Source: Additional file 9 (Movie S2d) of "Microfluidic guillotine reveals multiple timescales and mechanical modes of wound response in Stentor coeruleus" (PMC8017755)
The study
The authors push Stentor cells through a microfluidic "guillotine" that bisects them lengthwise, follow the response of the fragments, and use chemical treatments to ask which cell components contribute to it.

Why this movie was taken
It belongs to a set comparing cilia of the membranellar band (the dense band of cilia around the cell's anterior, part of the oral apparatus) in untreated and drug-treated cells, before and after wounding. This cell was incubated in 25 µM NiCl2 for 5 h, chosen because nickel had been reported to act on cilia in ciliates, and then wounded; the accompanying analysis used the high-flow cutting condition (Regime 2). Single panel, greyscale transmitted light, no fluorescent marker. The methods give a 20x objective and a high-speed camera at 5000 frames per second. The printed clock runs from 0.2 to 199.6 ms. Scale bar 50 µm.

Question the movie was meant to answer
What, if anything, do the membranellar band cilia of a wounded, NiCl2-treated cell do over this interval?

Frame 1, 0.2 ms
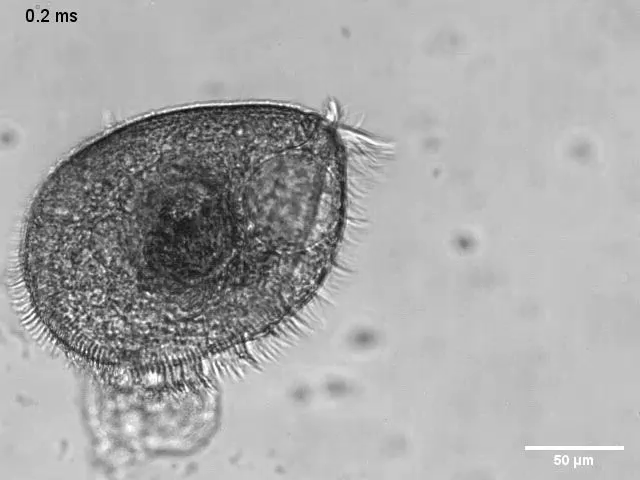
This is a single Stentor cell, or a fragment of one, drawn into a rounded body about 160 µm long instead of the extended trumpet of a feeding animal. Stentor contracts when disturbed, so the shape fits recent cutting, although one frame cannot date it. The membranellar band fringes much of its margin: closely spaced membranelles, each a plate of cilia that works as one unit. In untreated Stentor, axonemal dyneins bend these cilia at roughly 20-30 beats per second, and neighbours beat slightly out of phase, so metachronal waves run along the band and drive feeding and swimming currents. Nickel impairs ciliary motility in other ciliates, probably by acting on the axonemal motor machinery. The experiment asks whether the band still beats after nickel and wounding; 200 ms would cover about four to six normal cycles.

The band is still structurally present, with membranelles standing out as separate, mostly similarly angled rows and a longer tuft projecting at one corner. Nickel has therefore not stripped the cilia, but whether they are moving cannot be read from a single instant. A pale, vesicle-filled lobe beside the band may be cytoplasm escaping through the wound, though an attached or overlapping fragment is possible. The paler compartment inside the cell is probably a vacuole.

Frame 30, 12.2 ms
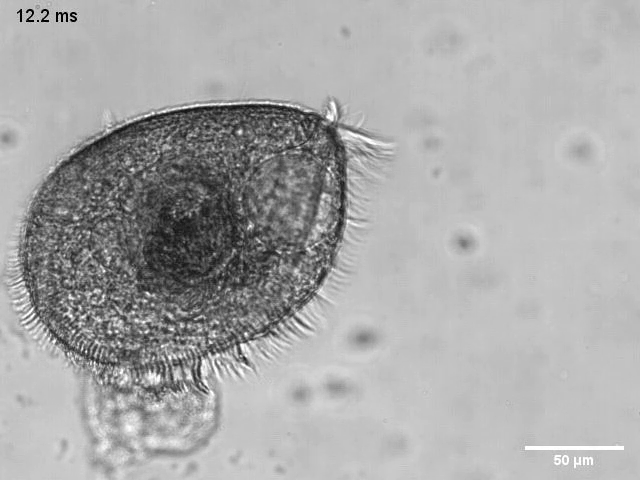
At least some membranelles can still bend after nickel and wounding. Beside the pale lobe, a small group that stood as several nearly parallel plates gradually gathers and curves over about 12 ms, leaving one dark, hooked plate with its tip swept sideways. A second bent group a little farther along the band also changes posture. The cell outline, the lobe and nearby particles stay in place, so drift or bulk flow is an unlikely cause; active dynein-driven sliding within the axonemes probably produces the bend, although tugging by neighbouring membranelles remains possible.

The response is uneven. Farther along the flank, roughly 55 µm from the hooked plate, spread membranelles also draw together into a dark pair by about 6-12 ms, whereas the band on the far side of the lobe and the long corner tuft hardly change. At a normal 20-30 beats per second, 12 ms is about a quarter to a third of a cycle, long enough for clear displacement in a vigorously beating band. This suggests weakened or patchy motility, but a full stroke, its frequency and any travelling metachronal wave are not yet established.

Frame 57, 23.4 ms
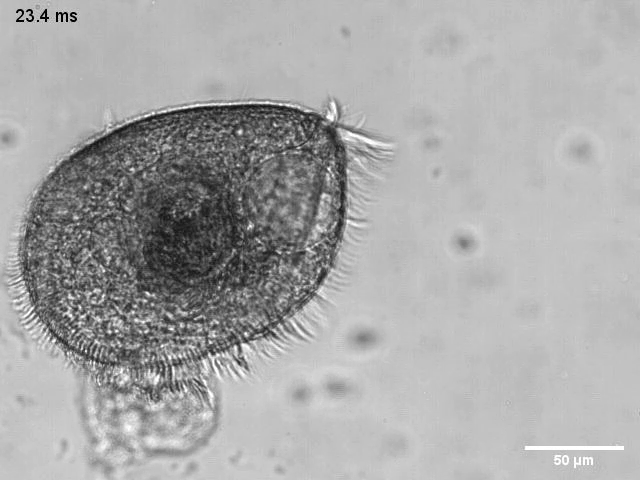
The membranelles beside the pale lobe are still moving, and the bend seen earlier now relaxes. The dark, hooked plate holds until about 18 ms, then loosens within a few milliseconds and separates into several slanted membranelles with distinct tips. The membranelles just along the band, over the lobe, also change angle and overlap. Gathering followed by opening fits a bend-and-release stroke, in which dynein sliding shifts between the two sides of each axoneme, although elastic recoil could account for the release.

The two phases together take about 23 ms, but a beat cycle is complete only when the same plates bend again, so this does not yet show whether nickel or injury has slowed the patch. The neighbouring bent group keeps nearly the same posture, and the far-side band and corner tuft barely change. Nickel may have affected membranelles unequally, but damage or crowding near the lobe could also disturb coordination. Staggered angles hint at a local metachronal wave, but repeated strokes are needed to establish it.

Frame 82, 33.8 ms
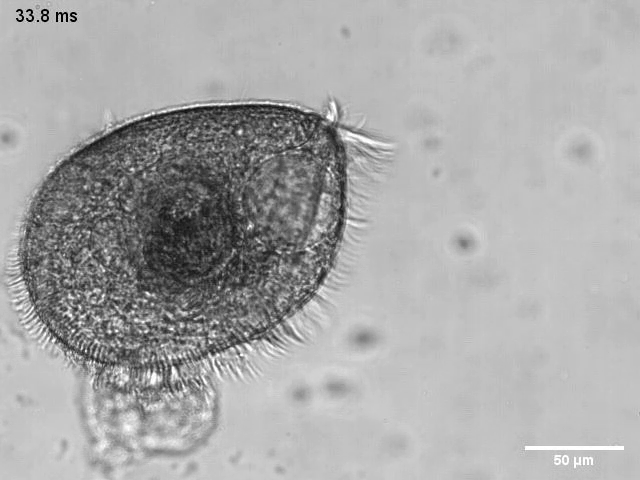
The bend is now released in the neighbouring group of membranelles, the one that had held its posture while the patch beside the lobe opened. Its dark, bunched plates loosen mostly within the first 5 ms, and by about 30 ms they stand as separate, slanted membranelles. That group was therefore delayed rather than arrested by nickel. Over the lobe, the long slanted tips also swing into a shorter, more upright row, probably partly because they tilt out of the focal plane, while a dark hooked tuft there fades later.

Farther along the flank, the place where membranelles crowd together shifts roughly 10 µm toward the lobe: the pair that had drawn together by 12 ms loosens while plates on its lobe side darken and lean together. Release near the lobe passed outward, from its edge to the next group, but this crowding moves inward, so the direction of any metachronal wave is unclear; hydrodynamic or basal coupling between dynein-driven plates could produce either. One pass cannot show that it repeats. The far-side band and corner tuft still barely move, so motility remains regional.

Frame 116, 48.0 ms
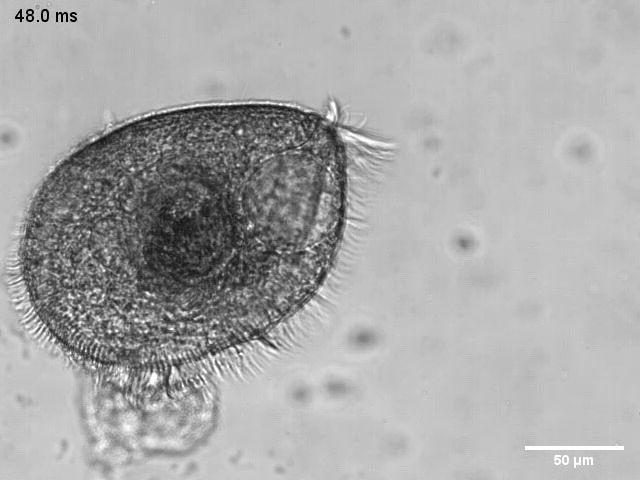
Bending now appears in two separate parts of the band at once, so activity in this nickel-treated, wounded cell is spreading to membranelles that had not yet bunched. On the flank, the gathering that had begun continues: by about 41 ms several slanted plates have converged into a dark, pointed bunch, which then largely holds its shape to 48 ms. Over the lobe, a dark plate also strengthens, lengthens and curls at its tip, while membranelles between the two groups remain separate.

The bunches lie roughly 50 µm apart, as expected if two crests of a metachronal wave occupied the band together, although two independently active patches could look similar. The new hooked plate resembles the one at 12 ms but stands about 15 µm farther in over the lobe, so other membranelles are bending and this is not a second stroke of the first group. On the flank, the bunch likewise lies nearly 20 µm nearer the lobe than the plates that drew together at about 10 ms. Both shifts run the same way along the band and fit crests passing from the flank toward and over the lobe. The far-side band stays nearly still and the corner tuft only narrows slightly, so motility remains regional.

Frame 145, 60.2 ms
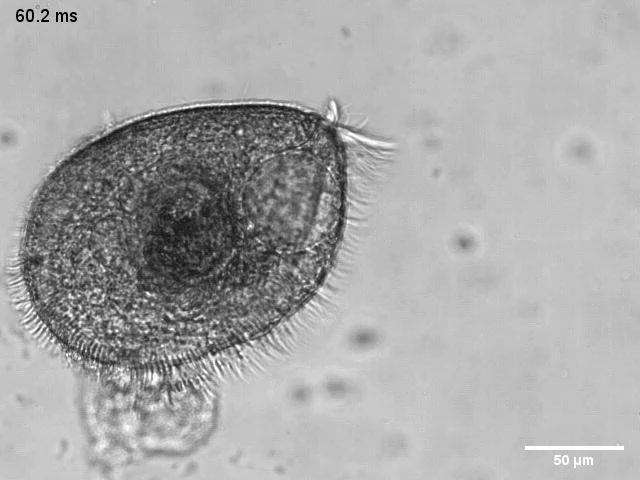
The membranelles now release from both bent patches of this nickel-treated, wounded cell. The flank bunch stays dark and pointed until about 56 ms, then opens within roughly 3 ms into separate, slanted plates. The hooked plate over the lobe holds slightly longer and loosens mainly after 58 ms, into several shorter tips. A long hold followed by quick release fits a pause at the end of a dynein-driven bend, then a switch to sliding on the opposite side of the axonemes or elastic recoil.

From first gathering to release, the flank group took about 25-30 ms. That is already most of a normal 35-50 ms cycle, yet these plates have not begun to gather again, so their full cycle must be longer. Plates over the lobe and on the outer flank swing back almost together with the release, and no bunch has yet formed immediately beside either patch; any travelling wave is therefore slow or broken, and loosely coordinated patches remain possible. The corner tuft only draws into a tighter bundle, and the far-side band remains nearly still, so nickel or injury may have affected the band unevenly.

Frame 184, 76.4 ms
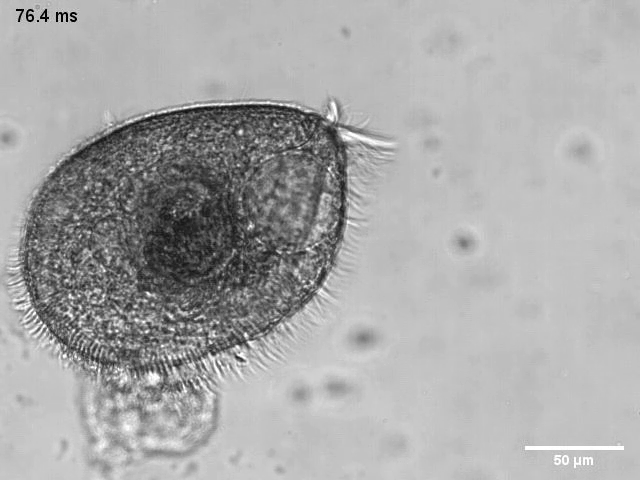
A new bend forms on the flank just beyond the pale lobe, so at least some membranelles in this wounded, nickel-treated cell enter another round of activity. The plates there are still separate and slanted at 60 ms. They crowd slightly, then over about 67-74 ms fold into a small, very dark hook close to the cell surface, which persists to 76 ms. Folding over several milliseconds followed by a hold fits dynein-driven bending of several plates together, perhaps in a recovery-like posture near the surface, although plates tilting along the line of sight could also look short and dark. It lies where the neighbouring bunch opened at about 26-28 ms, so the same membranelles may be bending again after some 50-60 ms.

Over the lobe, the longer hooked tips shorten into a more even slanted row, continuing their release. The new bend lies between the two patches that relaxed earlier, so coupling to either is possible, but local, irregular strokes remain as likely. The far-side band and corner tuft hardly change, so the uneven motility persists.

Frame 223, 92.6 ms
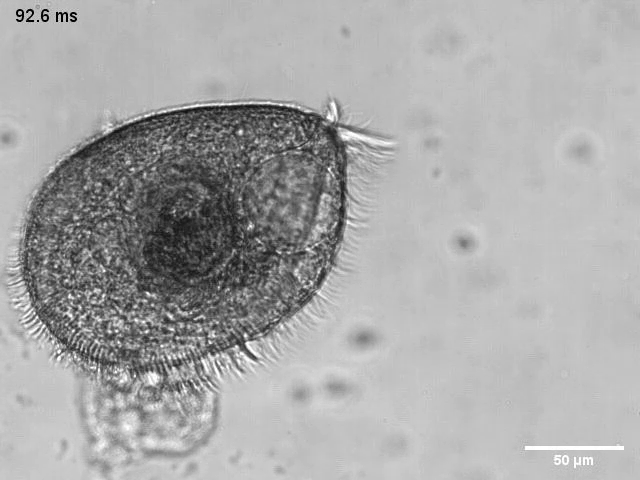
The membranelles folded against the surface just beyond the pale lobe now release, and their immediate neighbours swing outward, so this nickel-treated region was not locked in its bend. The short, dark hook holds until about 79 ms and within a few milliseconds opens into faint, separate plates where it stood. While it is still opening, a second dark plate rises from the surface about 5 µm farther along the flank, and by 92 ms it reaches roughly 10-13 µm from the margin as one curved unit. Because both are visible together at about 81-85 ms, the extended plate is an adjacent group and not the hook unfolded. Its members stay together, probably because their dynein-driven bends remain in phase or the plates cling to one another; tilting into the focal plane could account for some of the lengthening.

Release of one group as the next extends suggests close coupling between them, hydrodynamic or basal, but one pair cannot show a travelling wave. Over the lobe and farther along the flank, membranelles shift only slightly. On the far side of the lobe, a few plates start to lean together after about 85 ms; the rest of that band and the corner tuft remain nearly still.

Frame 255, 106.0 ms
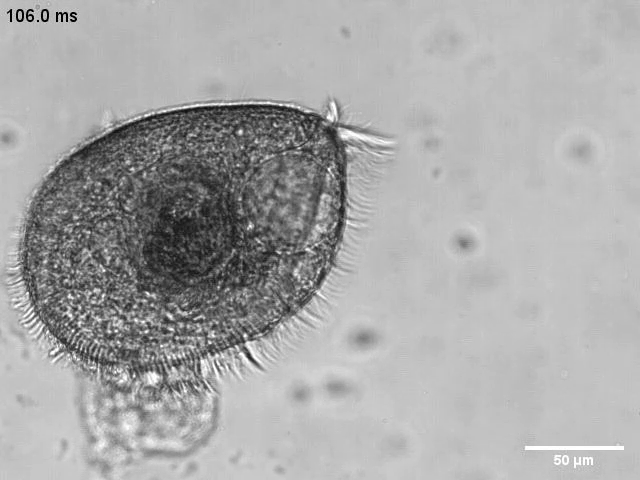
The membranelles that rose just beyond the pale lobe complete their outward swing slowly and are then held extended, still acting as one unit. Their dark plate loses some of its curve and reaches about 15 µm from the surface. It remains bunched to about 104 ms, then its base pales and narrows at 106 ms, perhaps as a new bend begins there or its members start to separate. Straightening fits dynein-driven bends running out toward the tips or relaxing elastically. Rising and holding have together taken some 25 ms, more than half of a normal cycle, so a complete stroke here is probably slow.

On the far side of the lobe, a few membranelles gather into a small, projecting tuft from about 93 ms and lengthen to 106 ms. That part of the band is therefore not wholly inactive, as I had suggested, although passive tugging is possible. At the lobe's near edge, plates begin to draw together again from about 100 ms, while the corner tuft barely moves. These scattered movements show loose coordination, but cannot separate nickel's effect from injury.

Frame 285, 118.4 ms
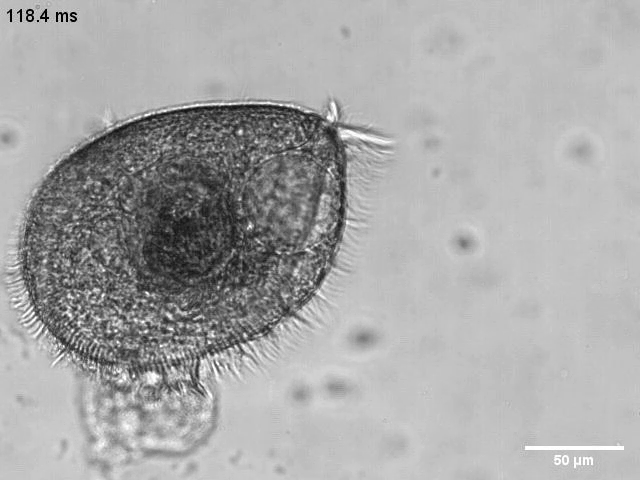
A bend now runs from base to tip through the extended group on the flank, just as membranelles at the lobe's near edge bend again. From about 107 ms the proximal part of the flank plate swings toward the lobe while its tip still points outward; the kink moves outward and nears the tip by about 114 ms, and the plates then stand separate. Propagation from base to tip is what sliding driven by axonemal dyneins should produce and is hard to explain by tugging alone. The group had moved as one unit for roughly 30 ms, probably until its bends fell out of phase or contact gave way.

At the lobe edge, plates that had been drawing together form a dark, curved plate with a swept tip by about 110-112 ms, which persists to 118 ms. It stands where the hook stood at 12 ms, so this patch takes about 100 ms per cycle, near 10 beats per second and about half the normal rate or less. The bend at 48 ms lay farther in over the lobe and was a different group. Across the lobe, the small tuft stops leaning away and swings back toward the lobe after about 112 ms. On the outer flank, plates converge again from about 110 ms into a dark pair. The corner tuft barely moves.

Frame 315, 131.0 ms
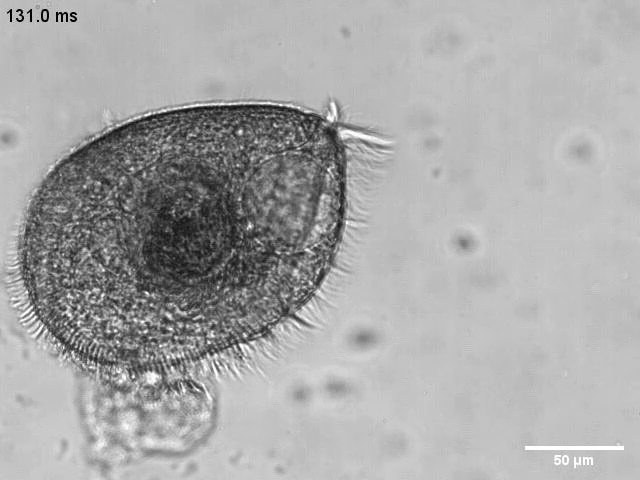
The membranelles at the lobe's near edge finish another bend while a separate group on the outer flank tightens into one, so this wounded, nickel-treated band is still motile. The dark, curved plate holds to about 121 ms and is gone by 125 ms, leaving shorter, dark, curved tips slightly farther in over the lobe. The hold followed by quick loss repeats the earlier pattern, and this release comes about 100 ms after the one near 21 ms, which confirms a cycle slower than normal. Dynein sliding probably switches sides of the axonemes, although elastic recoil or tilting out of focus could contribute.

On the outer flank, the plates that began converging near 110 ms form a dark, pointed bunch, sharpest from about 123 ms and persisting to 131 ms. It lies roughly 55 µm from the released plate, where plates drew together at 6-12 ms and about 20 µm beyond the bunch seen at 41-56 ms. If it is the same patch, it too repeats only after about 115 ms. Membranelles between the two active places stay mostly separate. Across the lobe, the small tuft swings lobeward and no longer projects distinctly by 131 ms, evidence that it too can release; the corner tuft barely moves.

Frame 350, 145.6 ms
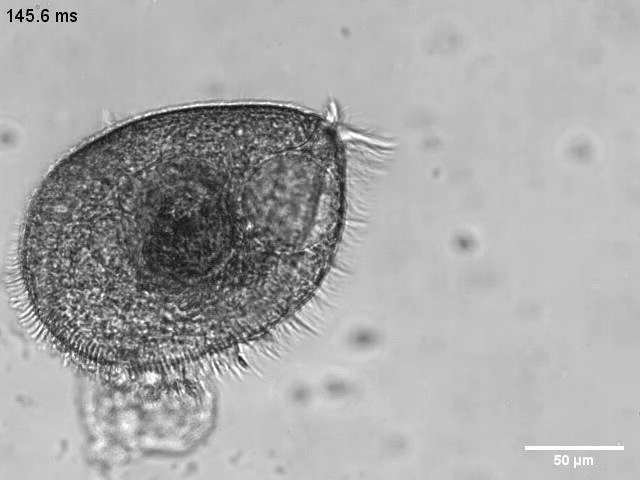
The membranelles just beyond the pale lobe fold against the surface again, so this wounded, nickel-treated band can repeat a stroke at one site. Separate slanted plates begin to crowd at about 134-136 ms, draw into a short, dark hook by 138-141 ms, and hold it through 145 ms. A hook of similar form stood here at 70-79 ms, within about 2 µm. If these are the same membranelles, they refolded after roughly 70 ms, or about 14 beats per second, slower than normal Stentor but faster than the 100 ms or so at the lobe edge. The rhythm therefore differs between neighbouring sites, and nickel or injury could each slow or desynchronise dynein-driven bending.

On the outer flank, the pointed bunch frays from about 138 ms and stands as separate plates by 143-145 ms, after some 20-25 ms bunched. Its release overlaps the folding nearer the lobe, which could reflect loose coupling or coincidence. Over the lobe, the dark, curved tips stay gathered and shift a few micrometres farther in. The far-side band and corner tuft barely move.

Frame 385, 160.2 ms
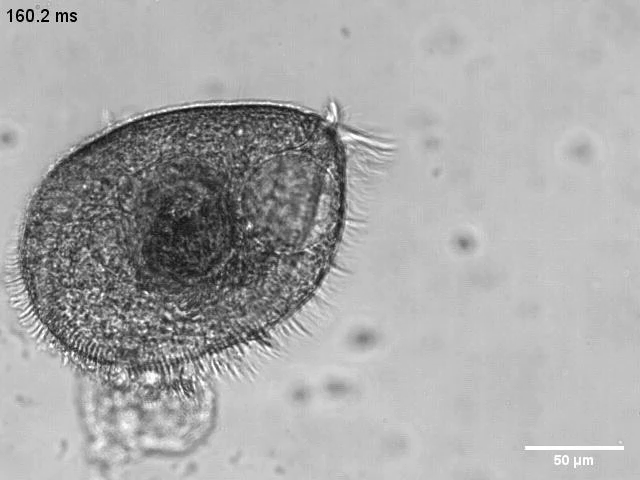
The membranelles just beyond the pale lobe unfold and separate, while a group about 15 µm farther along the flank folds in turn. The short hook lengthens into a dark, nearly straight plate by about 150-152 ms, stays bunched to 155 ms and opens into separate plates by 158 ms. From folding to separation this takes roughly 20 ms, similar to the earlier hook at this site, so the form and duration of the stroke are fairly constant even where its repetition is slow. Here one group clearly passes from fold to extension, as expected of dynein-driven bends moving out along the cilia.

The second group darkens into a low hook from about 151-153 ms and holds it to 160 ms. It lies between the hook and the outer bunch that opened near 140 ms, so either neighbour could have led it. The order from outer flank to this site repeats that of 10-45 ms, which favours a slow metachronal wave moving toward the lobe, although independent strokes remain possible. Over the lobe, the dark tuft at 160 ms stands 6-8 µm farther in than the plate that released at 123 ms; the bend has shifted inward along the band, in the same direction. The far-side band and corner tuft barely move.

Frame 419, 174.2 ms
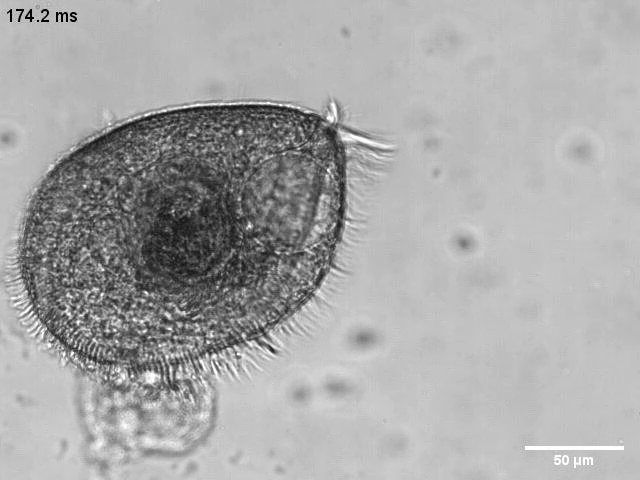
The membranelles that folded second on the flank now swing outward, repeating the fold, hold and extension seen in the group nearer the lobe. Their low hook loosens from about 162-165 ms and lengthens into a dark plate roughly 10 µm long, still bunched at 174 ms. After a hold of about 10 ms, the bend probably travels toward the ciliary tips as dynein sliding changes sides, with plates staying together through similar timing or contact. The same stroke form in two groups shows that the axonemes run a stereotyped bend even though its timing is loose. Plates farther out, which bunched at 118-140 ms, stay separate, as expected if activity had already passed them on its way toward the lobe.

Over the lobe, the dark, curved tuft persists for much of the interval, then thins, while several plates just farther in darken and draw their tips together by 174 ms; one bend ends there as the next forms beside it, again displaced inward. The corner tuft draws into a tighter bundle, which could be passive, and the far-side band barely moves. Motility remains patchy, whether from nickel or injury.

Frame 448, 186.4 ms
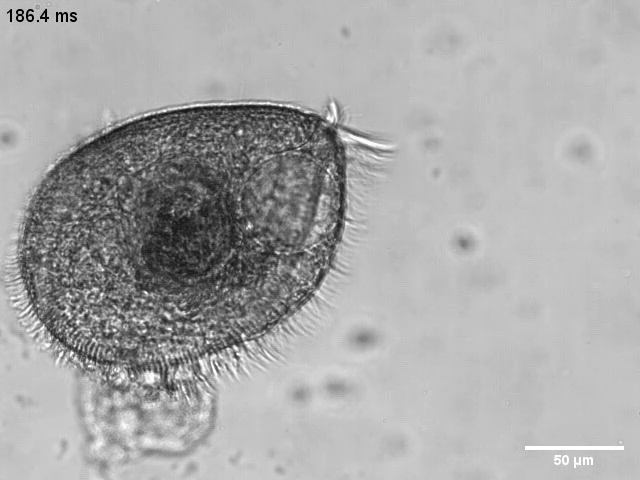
The membranelles in the second flank group complete their stroke and come apart, so the flank of this nickel-treated, wounded cell briefly stands open. Their dark, extended plate stays bunched to about 176 ms, frays around 178 ms and is separate slanted plates by about 180 ms. From folding to separation this took roughly 25-28 ms, close to the 20 ms of the group nearer the lobe. A bunch opened at this same place near 57 ms, so the patch has taken about 120 ms to repeat, near 8 beats per second. The stroke itself is fairly quick; the long wait between strokes is what slows the cycle.

Over the lobe, activity continues: several plates converge on a shared dark tip by about 176-180 ms and tighten to 186 ms, at the place that held a hooked plate at 40-58 ms. At the surface just beyond the lobe, plates begin to crowd from about 183 ms. The corner tuft tightens again into a smoother, curved bundle, whether by weak active bending or passively, and most of the far-side band barely moves. Open plates on the flank therefore mark a gap between local strokes, not arrest by nickel.

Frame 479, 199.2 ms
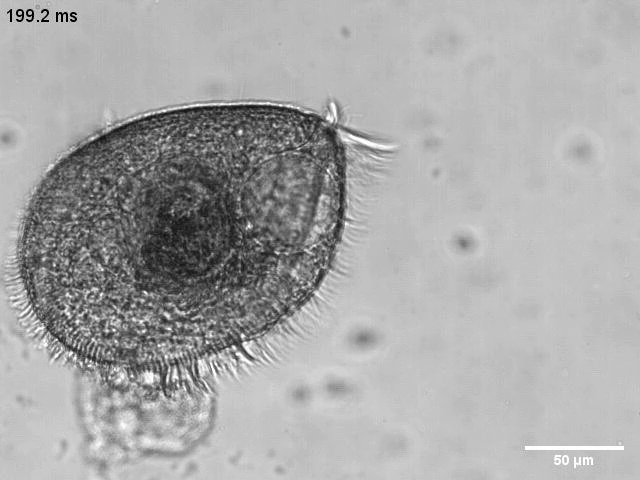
The membranelles on the flank just beyond the pale lobe begin another stroke. They darken at the surface from about 190 ms, then swing outward by 197-199 ms as one dark, curved plate roughly 10 µm long, still bunched. It stands where a similar plate rose from about 80 ms, so this group has taken close to 110 ms to repeat, against about 70 ms for the hooks a few micrometres nearer the lobe. Dynein-driven bending is still running, slowly and with different intervals at neighbouring sites.

Over the lobe, the gathered plates sharpen into a dark, hooked plate by about 188-191 ms and keep it to 199 ms, some 140 ms after a hook was held at the same place. Plates between it and the lobe's near edge separate, and at that edge others draw into a dark, curved pair by 195-199 ms, recalling the bends near 12 and 112 ms. On the far side, the small group that gathered at 93-131 ms crowds again weakly; the rest of that band and the corner tuft barely move.

Across 200 ms, therefore, 5 h in nickel plus wounding has not abolished membranellar beating. It is regional, slow and loosely coordinated, but without an untreated or unwounded cell here, I cannot assign that to nickel or injury.

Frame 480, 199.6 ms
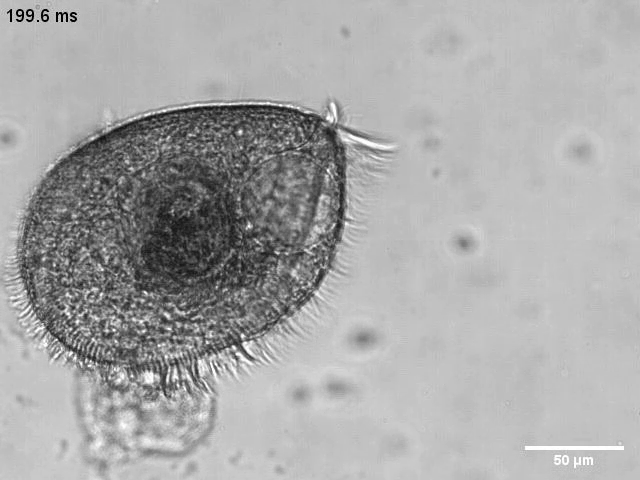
The membranelles do not visibly change over these last 0.4 ms, and none would be expected to: that is only about 1% of a normal 35-50 ms beat cycle, and even the quickest release seen here took about 2 ms. The flank group just beyond the pale lobe is still held together as one dark, curved plate, so the recording ends partway through its stroke, before the plates separate. The plates over the lobe, the far-side band and the corner tuft keep their postures.

This stillness therefore says nothing about nickel arresting the axonemal dyneins, and the conclusion from the whole 200 ms stands: some membranelles still bend, release and bend again after nickel and wounding, in slow, loosely coordinated strokes. Whether nickel or injury causes the slowing and patchiness needs the untreated and unwounded cells for comparison.

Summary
Stentor's membranellar band is a row of membranelles, each a plate of cilia that normally bends as one unit, driven by axonemal dyneins; slightly offset beats produce metachronal waves that drive feeding and swimming currents. In this nickel-treated, wounded cell, membranelles over the pale lobe and along the adjoining flank bent, released and bent again while the cell body stayed rounded and nearly still. At the lobe's near edge, bends stood near 12 and 112 ms and were re-forming at 199 ms; about 15 µm farther in, near 48 and 190 ms. On the flank, bunches formed near 10 and 125 ms at an outer site, and near 45 and 160 ms about 20 µm closer to the lobe. Just beyond the lobe, hooks formed near 75 and 143 ms, while adjacent plates about 5 µm away rose near 80 and 190 ms. Most sites therefore repeated after 100-140 ms, one after about 70 ms. One extended plate showed a bend passing from base to tip (107-114 ms). On the lobe's far side, only a small tuft gathered clearly (about 93-131 ms). The corner tuft slowly tightened.

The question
Membranellar cilia of this cell clearly still move: 5 h in 25 µM NiCl2 followed by wounding did not abolish beating. The best evidence is the repeated bend at the lobe edge (12 and 112 ms), the fold, extension and release at 138-158 ms, its counterpart at 151-180 ms, and the base-to-tip bend at 107-114 ms. The beat is slow, about 7-10 per second at most sites and 14 at one, and the far-side band is nearly still. The paper's companion movies help: bands of an untreated unwounded cell and an untreated wounded cell move throughout, repeating about every 42-45 ms with waves of about 0.55-0.6 mm/s, close to the 16-21 Hz and 0.57-0.58 mm/s reported elsewhere (PMC7017328). The nickel-treated unwounded cell moves only in scattered patches. Nickel rather than wounding is therefore the likelier cause of the slow, patchy beat, but this rests on one cell per condition.

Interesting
1. Plates near the lobe and along the flank beat, whereas the far-side band hardly moves. Nickel sensitivity may vary along the band, although injury or viewing angle could contribute. I am fairly sure of the difference, not its cause. Kymographs along the whole band, before and after cutting and with and without nickel, in many cells, would test it.

2. Individual strokes last roughly 20-30 ms, but most sites wait 100 ms or more before repeating. Nickel may delay the start of each bend more than the bend itself. I am fairly sure of the intervals, less of the reason, with only two strokes per site. Longer recordings over a range of nickel doses would test it.

3. Bends tended to shift along the band from the outer flank toward and over the lobe, for example 20 µm in about 35 ms on two occasions. A metachronal wave may persist but be slow and broken: correlation along the band is weak here (about 0.2, against 0.35-0.7 in the untreated cells), and the hooks just beyond the lobe do not fit it. Confidence is moderate for direction and low for mechanism. Longer recordings, cross-correlating neighbouring plates and changing medium viscosity, would test hydrodynamic against basal coupling.

